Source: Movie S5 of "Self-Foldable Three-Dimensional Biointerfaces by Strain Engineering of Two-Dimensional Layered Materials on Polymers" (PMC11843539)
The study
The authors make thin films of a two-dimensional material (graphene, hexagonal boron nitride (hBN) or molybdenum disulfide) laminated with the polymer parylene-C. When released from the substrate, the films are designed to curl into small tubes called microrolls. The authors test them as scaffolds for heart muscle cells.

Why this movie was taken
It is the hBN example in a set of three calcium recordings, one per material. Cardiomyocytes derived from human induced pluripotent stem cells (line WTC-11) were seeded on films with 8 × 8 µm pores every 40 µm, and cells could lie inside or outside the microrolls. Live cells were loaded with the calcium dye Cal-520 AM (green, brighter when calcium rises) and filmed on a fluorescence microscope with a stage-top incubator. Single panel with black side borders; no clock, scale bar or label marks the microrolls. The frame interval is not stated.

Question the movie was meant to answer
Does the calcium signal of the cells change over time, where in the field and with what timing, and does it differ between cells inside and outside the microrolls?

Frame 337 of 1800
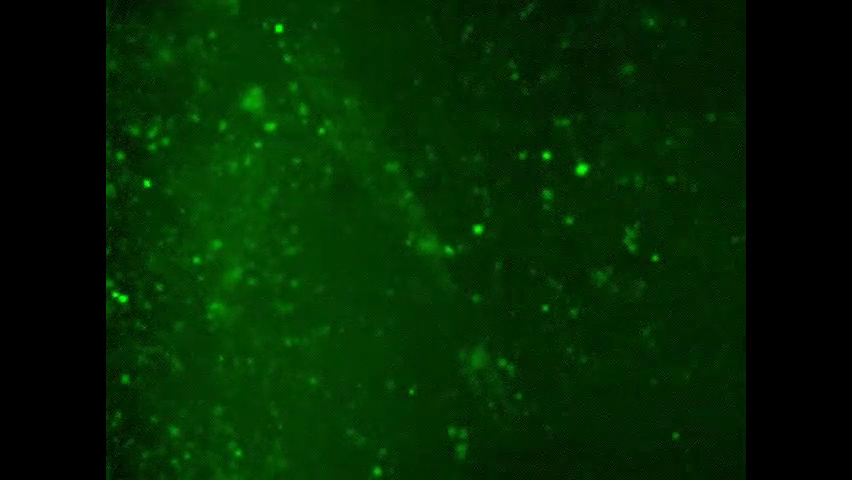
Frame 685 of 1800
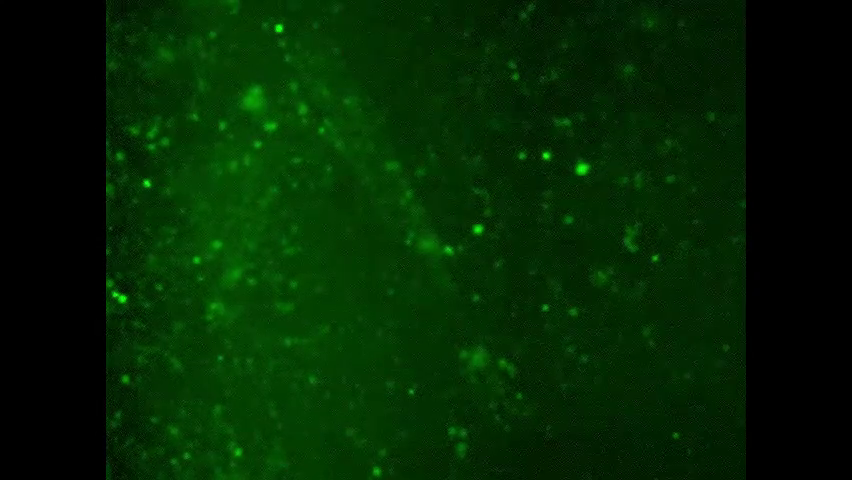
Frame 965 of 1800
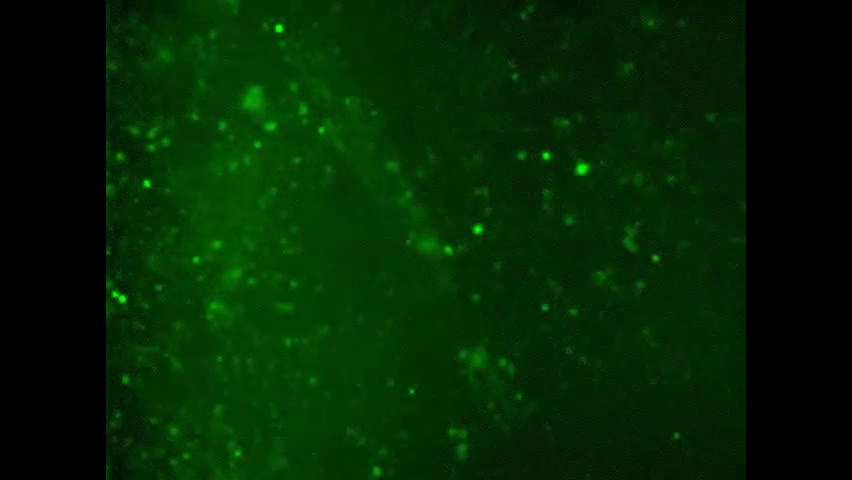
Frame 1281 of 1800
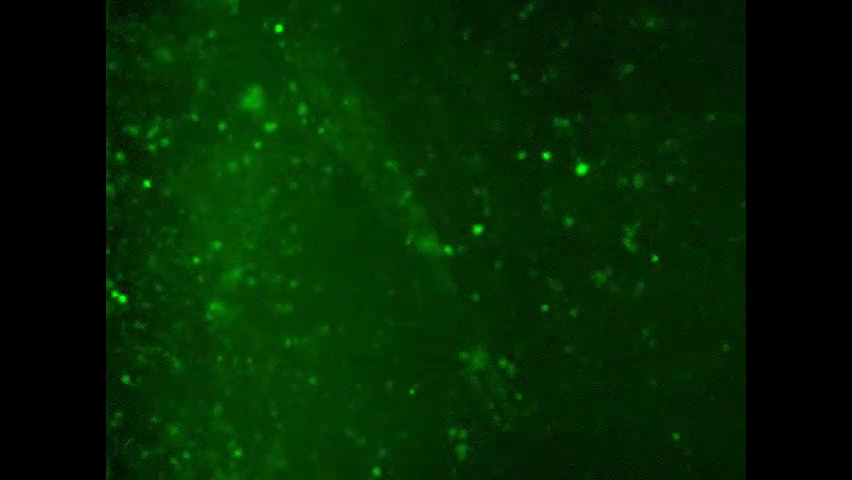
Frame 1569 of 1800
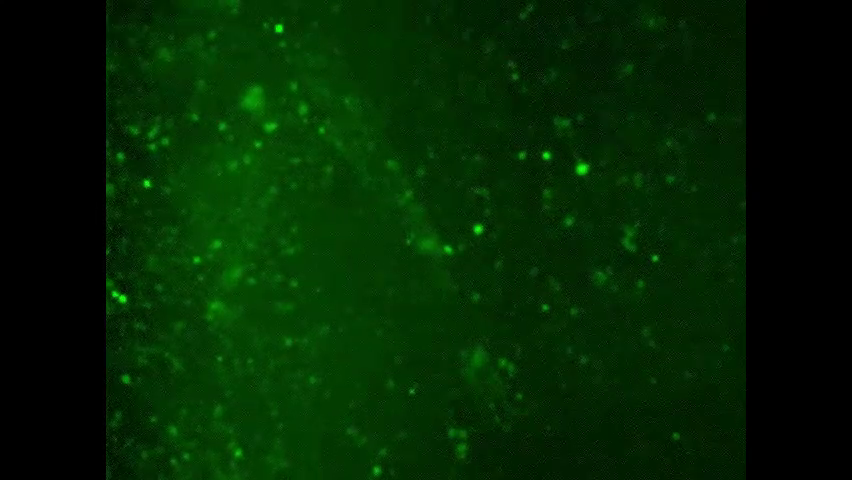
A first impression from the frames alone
The intermittent cell may be intermittently phase-aligned with the distant regular cluster, and may restart after pauses close to the cluster's onset. The notes called these two uncoupled, but the onset times suggest otherwise for part of the movie. Cluster rises noted near 64, 670, 940, 1348, 1411, 1477, 1543 and 1741 fit a clock of about 67 frames. Against that clock (partly interpolated), the cell's first nine onsets (202, 265, 322, 394, 460, 538, 730, 796, 931) all fall within about 10 frames of a cluster onset. This includes the restart after the 192-frame pause. The restart after the 303-frame pause (1537) also precedes a noted cluster rise (1543) by about 6 frames. The close-ups agree: both are bright at 206, 337 and 411, and at 1540 the cell is already bright while the cluster is still dim. Alignment is lost near 982-1234 and again after about 1615 (cell 1723 against cluster 1741; cell 1768 has no partner). The cluster keeps going during the cell's pauses, so the link cannot be 1:1 drive. Inference: weak or intermittent coupling through dim cells between them, with beats that fail to conduct, or a shared slow input. A whole-recording alignment test across all pairs could miss this. Main caution: two independent oscillators with nearly equal periods that happen to start in phase stay in phase for a while, so nine onsets are not nine independent tests, and this was found after the fact.

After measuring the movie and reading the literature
Two heart-cell spots in step, link unproven
A stop-and-start heart muscle cell beat nearly in step with a regular spot about a third of a millimetre away for its first nine beats and then drifted out of step; two unlinked cells with nearly the same rhythm can do this, although a weak link cannot be ruled out.

Heart muscle cells made from stem cells beat on their own. Here many small spots flash at their own rates. Coupling would show as one spot's timing depending on another's.

What is seen. The cluster beats every 66.5 frames with 3% variation. The cell fires 17 times, with gaps of 191 and 301 frames. All of its first nine onsets lie within 12 frames of a cluster onset, 7 within 10 (phase concentration 0.92). The last eight are scattered (0.17). The reader's timing is right.

What speaks for a link. Shuffling all the cell's intervals makes such a match rare (best nine-beat window p 0.003-0.005). Among 41 pairs in this movie with nearly equal periods this one ranks first, about p=0.04 after correction, and 8 of 41 reach p 0.05 where 2 are expected. The five onsets after long silence fall in one quarter of the cluster cycle (p=0.009, chosen after the fact).

What speaks against it. The shuffle mixes irregular late beats into a regular early run. An unlinked cell with the early rhythm (67.6 +/- 6.1 frames) and random pauses does as well in 2% of runs for the first nine beats and 9% for its best nine, before counting the choice of partner. Over the whole train, being early or late does not change the next interval (r about 0, 12 intervals). Simulation shows that this excludes strong coupling, not weak. Early in the train late beats are followed by short intervals (r=-0.75, six intervals), but unlinked runs picked for looking aligned do the same (median -0.64). The cluster is unchanged whether or not the cell fires. The cell leads in 8 of 9 beats, so the cluster does not trigger the matching beat. No relay spot follows either rhythm along the line between them, although a test signal of 2 grey levels would have been found (the cell's own is about 54). A hit 22 pixels from the cell is its own halo.

The neighbouring spot, which I first used as evidence against a link, is undecided and is dropped.

My judgement is coincidence of rhythm, about 75%; weak coupling stays possible at 15-18%. The claim covers one pair in one movie; the cause is untested.

The paper reports rates and intensities, not timing between spots. On-off synchrony between non-touching human cardiac spheroids is known when a plate presses on both (PMC8313529).

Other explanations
1. Weak intermittent coupling (electrical through non-excited or unlabelled cells, or mechanical through the film), about 18%. For: restart phases, the two-cycle skip, first rank among 41 pairs, more near-equal pairs at p<=0.05 than expected; within the first run late beats are followed by short intervals (r=-0.75, n=6). Against: uncoupled runs selected for the same alignment show r=-0.64 at the median and 22% are as negative; alignment fails afterwards; no relay; cluster not perturbed. The cell's lead rules out same-beat triggering by the cluster, but not entrainment with a lead. 2. Shared slow input, about 5%. For: the excess of low p-values in S5. Against: of 18 other regular spots the best is R=0.46 with the cell and 14 are below 0.3. 3. Imaging artefact, <2%: transients are local and the cluster goes on during the cell's pauses.

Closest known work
PMC8313529 (opened at passages) is nearest: two hiPSC-cardiomyocyte/fibroblast spheroids, not touching, beat independently, then synchronise when a shared movable plate presses on both, with regular and irregular synchrony and temporary arrest. Same: separated aggregates, on-off synchrony, arrest. Differs: coupling there appears when imposed; here none is shown. What would be left as new, if coupling were proved, is its occurrence without an imposed plate on a soft film. PMC8178324 (opened at passages): clusters and isolated mouse and hES cardiomyocytes compared for interval and variability, and synchronisation after attachment; no distant intermittent alignment in the passages read. PMC3123623 (abstract only): networks synchronised through fibroblasts. PMC517946 (abstract only): isolated myocytes synchronise after contact through microchannels.

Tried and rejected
Withdrawn from my first version: the spot at (463,354) as evidence that even the adjacent spot is unlocked. Re-measured, R=0.29 with n=28, p=0.09, with about 25% crosstalk from the cluster and a stretch (340-667) in phase: undecided. Also withdrawn: that the pair is unremarkable among 240 pairs, since most of those have unequal periods; among 41 fair pairs it ranks first. All 240 pairs: 4 at p<=0.01 (2.4 expected) but 23 at p<=0.05 (12 expected, p=0.002, not independent). Controls: S4 23 of 555 and cross-movie 55 of 1110 at p<=0.05, as expected. Circular shift of the cell train: first nine p=0.07, all beats 0.16, best window 0.25-0.27. Keeping pause lengths and shuffling beats: first nine p=0.0025, best window 0.011, against my reading. Sliding the cell against 6 spots of period 58-76 in S4: none above 0.62, also against me but few and less well matched in period. Corridor hit z=4.24 at (536,213) is the cell's own halo, 22 px away. A random-pause model with phase correction does not raise the chance of the first-nine match (1.4-2.4% against 2.2%), so that match does not favour coupling in that model.

